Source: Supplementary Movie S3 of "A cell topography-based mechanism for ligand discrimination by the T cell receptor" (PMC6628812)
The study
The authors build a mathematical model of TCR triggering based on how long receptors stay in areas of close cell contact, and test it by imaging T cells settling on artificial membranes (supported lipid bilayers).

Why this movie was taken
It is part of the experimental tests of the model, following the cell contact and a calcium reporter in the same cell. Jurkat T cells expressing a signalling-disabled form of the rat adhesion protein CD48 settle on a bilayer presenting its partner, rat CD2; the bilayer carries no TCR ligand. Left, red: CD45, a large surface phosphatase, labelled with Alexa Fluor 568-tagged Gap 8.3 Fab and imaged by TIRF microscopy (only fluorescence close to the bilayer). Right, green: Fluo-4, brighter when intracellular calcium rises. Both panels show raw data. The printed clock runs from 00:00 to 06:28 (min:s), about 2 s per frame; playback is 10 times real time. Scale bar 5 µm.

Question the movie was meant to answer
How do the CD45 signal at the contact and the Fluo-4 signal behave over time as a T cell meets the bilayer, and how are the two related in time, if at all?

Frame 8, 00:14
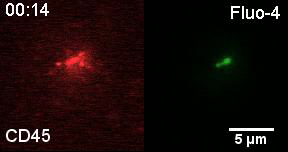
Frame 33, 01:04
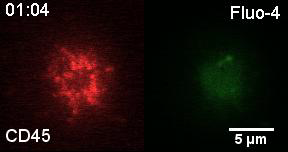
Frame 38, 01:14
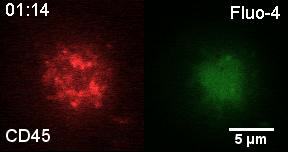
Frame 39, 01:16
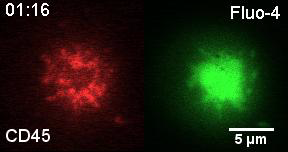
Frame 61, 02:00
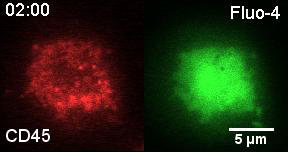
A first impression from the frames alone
The oldest contact site resists CD45 exclusion, and CD45 later reappears there. Seen: the first CD45-bearing touch (00:14) marks a place that stays CD45-bright at 00:54-01:16, while the gap opens about 2 µm away from it. When a CD45 cluster sits inside the gap at 02:24-03:28, it lies within roughly half a micrometre of that landing site. It barely moves while the cell margins do, and spots return nearby at 04:36-04:48. Known: in the simplest segregation picture, the longest-held adhesion should be the best CD45-excluding zone. Inference: the first touchdown may leave a lasting scar, such as a folded microvillus bundle, a trapped pocket, a local bilayer defect or an actin-anchored patch, that keeps CD45 in and divides the close contact. If so, the contact remembers where it landed, and time since touchdown does not predict exclusion. The notes treat the cluster as a local loosening without linking it to the landing site.

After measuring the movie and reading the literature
A CD45 speck lingers near the landing point
In the one T cell filmed, a small speck of the phosphatase CD45 recurs for about four minutes close to where the cell first touched an artificial membrane, but most of that first-touch area loses CD45 as usual and the closeness may be chance.

The reader made two claims about a Jurkat cell landing on a CD2 bilayer: the oldest contact site resists CD45 exclusion, and CD45 later reappears there. This is one landing by one cell, and no second film repeats the experiment. The first claim fails. The second is seen, but its link to landing is untested.

The first-touch area as a whole clears. Averaged over its 5.8 µm2, CD45 starts at 1.38 times the footprint median, along with most of the inner contact, then drops below the median from 02:00 on. Later-touched membrane nearer the edge keeps more CD45, though age and distance from the edge cannot be separated. The landing point's early brightness is ordinary for its position (81st percentile), and it dims around 02:00-02:22, when a different spot almost 1 µm away is stronger. In Movie S2, with CD45 on the bilayer, none of three oldest zones resists early exclusion, although two partly refill later.

From 02:24 a CD45 spot does sit close to the landing core: within 0.6 µm in 11 of 11 windows up to 03:28, and in 30 of 41 windows to the end of the film. It fades near 03:45 and comes back. It was absent before the cell arrived. It is the most persistent of five inner spots, but only marginally the brightest: contrast 1.450 against 1.435 for the best of 26 separate inner positions, and one of 77 positions over the whole contact matches it.

Is nearness to landing meaningful? With five persistent spots, at least one would fall within 0.6 µm of the core about 17% of the time and within 1 µm about 40%. The link was also noticed afterwards. Nor does its steadiness show anchoring to the bilayer, because the interior pattern of the contact hardly shifted either.

The simplest reading is an ordinary island of CD45-bearing membrane in an uneven close contact. The source paper shows such islands for bilayer CD45, at least some over slits in CD2, in Fig. S5, and patches in or near the gap of another cell in Fig. 3D, without discussing them in the passages read. Trapping and unevenness in the same kind of contact are reported in PMC7091464. What remains new is one unreplicated coincidence in space. Measuring island-to-landing distances over many landings, with a membrane dye and labelled CD2, would settle it.

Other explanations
1. Landing scar (microvillus bundle, actin anchor, local bilayer defect): fits the location. Against: most of the first-touch area, including the brighter green lobe (0.70x in frames 106-136, 11th percentile edge-matched), becomes CD45-poor; the spot is weak in frames 51-72, when a different spot is stronger; absent before contact, so no visible fluorescent defect. About 12%.
2. CD45-bearing vesicle just under the membrane: fits fading and return; a near-fixed place for four minutes fits less well; Fab internalisation not tested. About 9%.
3. Membrane or Fab fragment left on the bilayer at landing: cannot be pre-existing; could be deposited; the dimming and 0.4-0.5 µm slow shift argue against. About 6%.
4. Display rescaling, compression or camera pattern: local ratios remove rescaling, and the spot is absent before contact. Under 3%.

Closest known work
Nearest: PMC7091464 (opened). Same: Jurkat rCD48 cells on CD2-spacer bilayers, heterogeneous contacts, probes trapped inside. Differs: bilayer quantum dots, not cell CD45. Left as new: only the position of one CD45 island relative to one landing point, unreplicated.
PMC6628812, the source (opened): Fig. S5 already shows CD45 islands inside the contact.
PMC10036606 (opened): microvillar close contacts persist, with persistent CD45 exclusion; here one part of the first-touch area has CD45 later.
PMC5821895 (opened): early microvillar contacts grow with TCR-CD45 separation; no return of CD45 to a landing point in the passages read.
PMC8222282 (opened): CD45 pre-excluded at microvillus tips in primary cells, opposite to a CD45-bright first touch.
PMC8488633 (opened): CD45-depleted CD2/CD58 contacts; no landing analysis in the passages read.
Chang et al. 2016 could not be opened (a check was a wrong id).

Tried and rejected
Discarded: a loose early age map (31 µm2 at frame 8, mostly background), replaced; a gap mask that left out the landing region and gave chance values of zero, replaced by convex-hull masks; a null that crashed on a missing mask. Downgraded: the 200-control contrast ranking, because controls overlap; the non-overlapping version leaves the spot only marginally brightest. Withdrawn: the argument that the spot is fixed while the footprint centre moves 0.9 µm, since the interior texture hardly moves. Widened: the one-spot chance of 3-4% within 0.6 µm becomes about 17% with 5 spots. Set aside: green dots and lower-right debris as fiducials. Searches for landing-site memory and CD45 return found nothing closer.

